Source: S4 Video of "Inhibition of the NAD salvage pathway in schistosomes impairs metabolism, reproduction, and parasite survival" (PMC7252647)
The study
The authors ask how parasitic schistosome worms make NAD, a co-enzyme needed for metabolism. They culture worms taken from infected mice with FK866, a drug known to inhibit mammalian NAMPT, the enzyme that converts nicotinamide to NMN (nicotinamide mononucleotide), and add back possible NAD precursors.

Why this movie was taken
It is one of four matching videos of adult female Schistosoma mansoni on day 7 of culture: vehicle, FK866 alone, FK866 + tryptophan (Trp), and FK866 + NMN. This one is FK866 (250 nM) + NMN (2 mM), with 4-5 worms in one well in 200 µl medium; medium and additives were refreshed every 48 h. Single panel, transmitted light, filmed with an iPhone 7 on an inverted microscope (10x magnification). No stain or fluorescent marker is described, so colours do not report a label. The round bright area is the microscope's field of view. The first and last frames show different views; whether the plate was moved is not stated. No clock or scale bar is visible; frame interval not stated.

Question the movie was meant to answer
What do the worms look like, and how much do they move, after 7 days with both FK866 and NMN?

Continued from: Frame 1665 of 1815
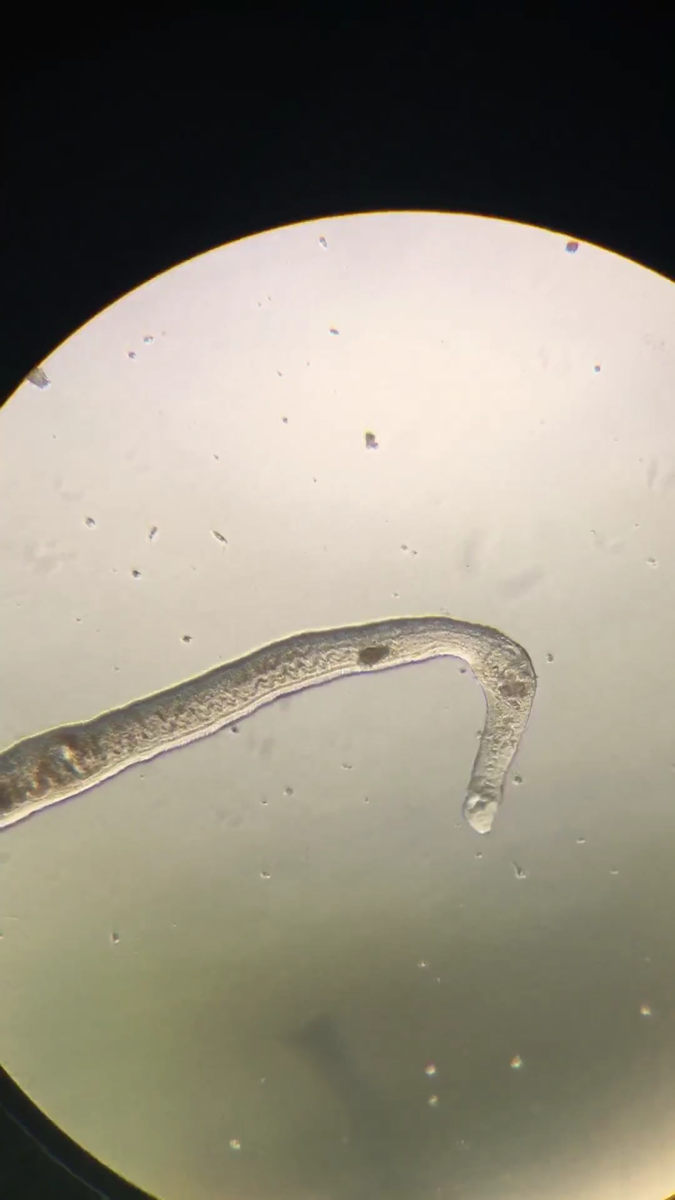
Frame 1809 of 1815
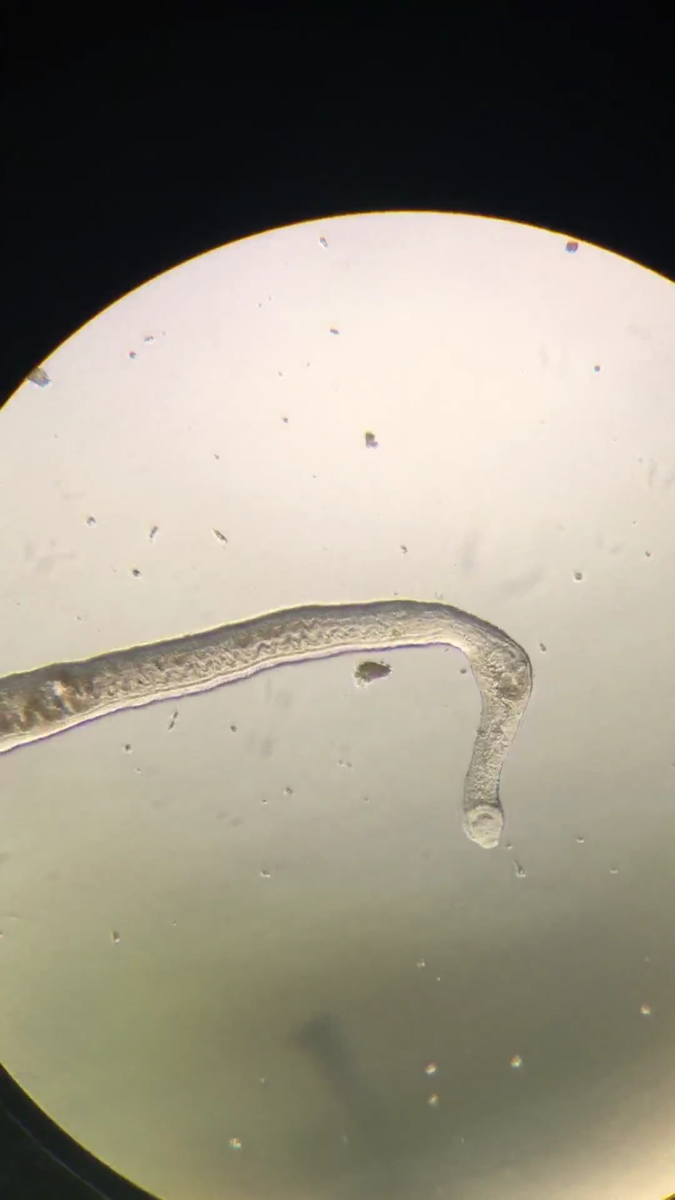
The worm with the pigment-filled tail is actively sweeping its head through a full cycle of alternating bends, while debris shows that the plate is still. The head first tucks more tightly, then straightens, folds to the opposite side, straightens again and returns to a hook on the original side. Longitudinal muscle probably contracts alternately on the two flanks. When straight, the head is broad with a narrow neck behind it; folded to the opposite side it is slender, so circular muscle probably contributes too.

The forebody shifts about a body width across the egg-like body and back, largely opposite to the head, as bending or fluid recoil could produce. The egg-like body is slightly nudged and then fully uncovered, confirming that it lies outside the worm.

The rounded tip strengthens the oral sucker identification, and no gut contents are expelled. Smooth outlines and vigorous bending show preserved body integrity and neuromuscular function at day 7. This fits NMN sustaining NAD below an FK866-sensitive step, but rescue still requires comparison with FK866 alone.

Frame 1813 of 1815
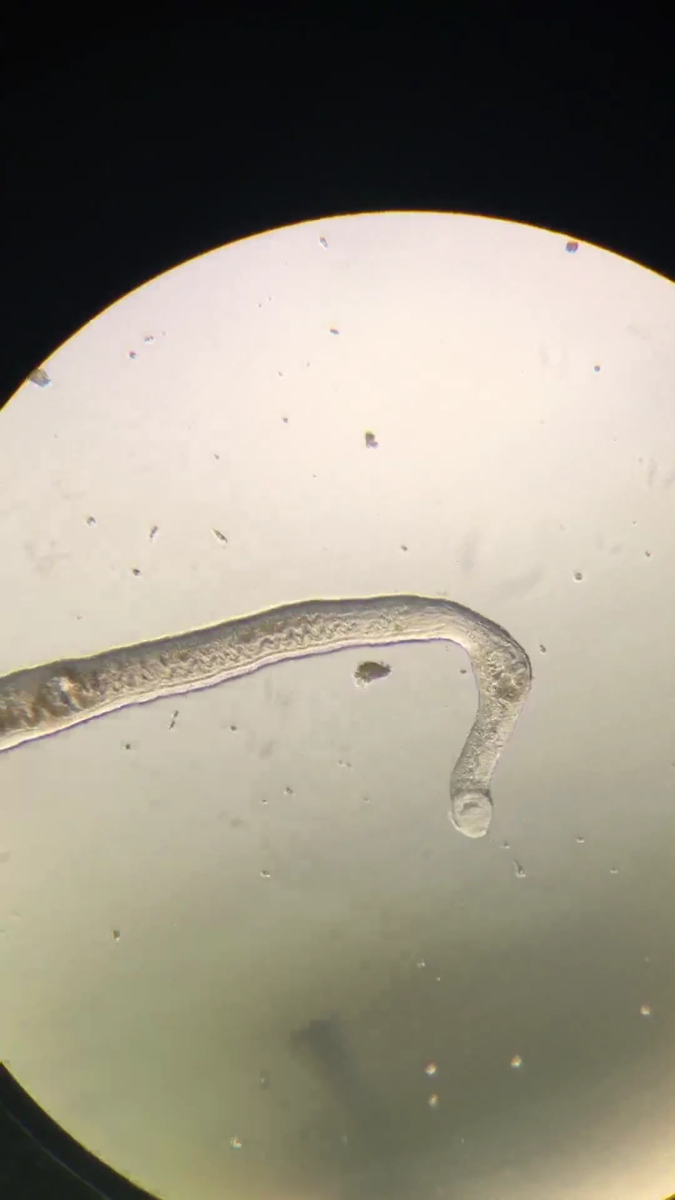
The worm with the pigment-filled tail is still moving its head as the movie ends, starting another small inward tuck on the side where the last cycle finished. The tip moves toward the body by roughly a third to half of the head's width, while the egg-like body and debris stay in place, so this is not plate movement. The hinge and its pigment patch barely move, which places most of the bending in the short segment in front of them; longitudinal muscle on the inner flank probably shortens a little further. The forebody also edges slightly away from the egg-like body, perhaps as recoil.

The rounded end now looks more like a smooth oval cup, consistent with the oral sucker tilting or changing shape, though no attachment or expulsion is visible. So brief a movement adds no new evidence for rescue, but shows that the activity had not stopped after the large sweeps.

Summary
Adult female schistosomes move by circular and longitudinal muscle beneath a living syncytial tegument. Both need NAD-dependent energy metabolism. FK866 should block NMN production where the parasite's NAMPT is sensitive; added NMN enters below that step.

With no clock, times are frame numbers. Following the plate by its eggs and debris resolves five worms, which fits the stated 4–5 per well, and each was seen at both ends. The upper and lower worms of the opening view were already moving by frame 73; the lower one's head swept across and dragged an egg-like body by 229. The third worm lifted and swung its head by 397, then passed a narrowing along its body by 489, swung its tail by 605 and withdrew it by 941. The neighbouring worm bent its head by 725 and its tail by 821. The broad worm swung its head into a hook by 1085 and reversed it by 1313, while the upper worm bowed about three body widths. The lower worm, with its pigment-filled tail (1437), reversed its head by 1665, completed a full bending cycle by 1809 and was still tucking at 1813. Short rests (741, 825) showed little beyond plate movement.

Outlines stayed smooth, and a regional plan of slender forebody, probable ovary and dense hind body recurred.

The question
After 7 days with FK866 plus NMN, the worms are elongated, smooth-edged and without visible blebbing or rupture (frames 1, 741, 1085, 1813). All five move: they bend heads or tails, bow or slide, and one passes a constriction (229, 489, 725, 1085, 1313, 1665–1813), with intermittent rests. Speed cannot be given without a clock, and no worm was followed throughout.

The companion videos make the contrast clear. Vehicle worms are also long and smooth and bend their heads (vehicle frames 1–37). With FK866 alone the worms are dark, coiled and rough-edged, and one loop holds the same posture at frames 5 and 1801. With FK866 plus tryptophan they are likewise dark and contracted, with rounded swellings on the body, and a curled head looks the same at frames 1 and 1441. So NMN, but not tryptophan, goes with near-vehicle form and movement. This fits NMN sustaining NAD below an FK866-sensitive step. The limits are one filmed well per group and no NAD measurement here. The route is also open: in mammalian cells, NRK1, the kinase that handles nicotinamide riboside, limits use of added NMN (PMC5476803), which does not settle it for worms.

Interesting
1. Egg-like bodies are abundant, and many look small, misshapen or ragged (1, 741). In other work, females in culture laid small, aberrant eggs once output declined, sooner without males (PMC3283563), and egg clumps also lie in the vehicle well, so culture is a likelier cause than treatment. Confidence is high that many are eggs, moderate on cause. Collect eggs at each medium change across all four treatments, then score shape, vitelline cells and development.

2. Gut pigment differs between worms: one tail is nearly empty (821), another packed (1437). No expulsion is shown; the haze at the third worm's head (397–405) is best read as its tip lifted out of focus. The difference could reflect feeding, gut transit or earlier voiding. Confidence is high in the difference, low on cause. Follow individual worms after a labelled red-cell meal and measure haem in worms and medium.

3. The lower worm sweeps its head early and late (137–229, 1541–1813) with its probable oral sucker free, and no attachment is seen in any worm. Vehicle heads also bend freely, so searching or normal behaviour on plastic is likelier than weak adhesion. Confidence is high for sweeping, low for its meaning. Compare attachment under gentle flow across treatments, with and without males.

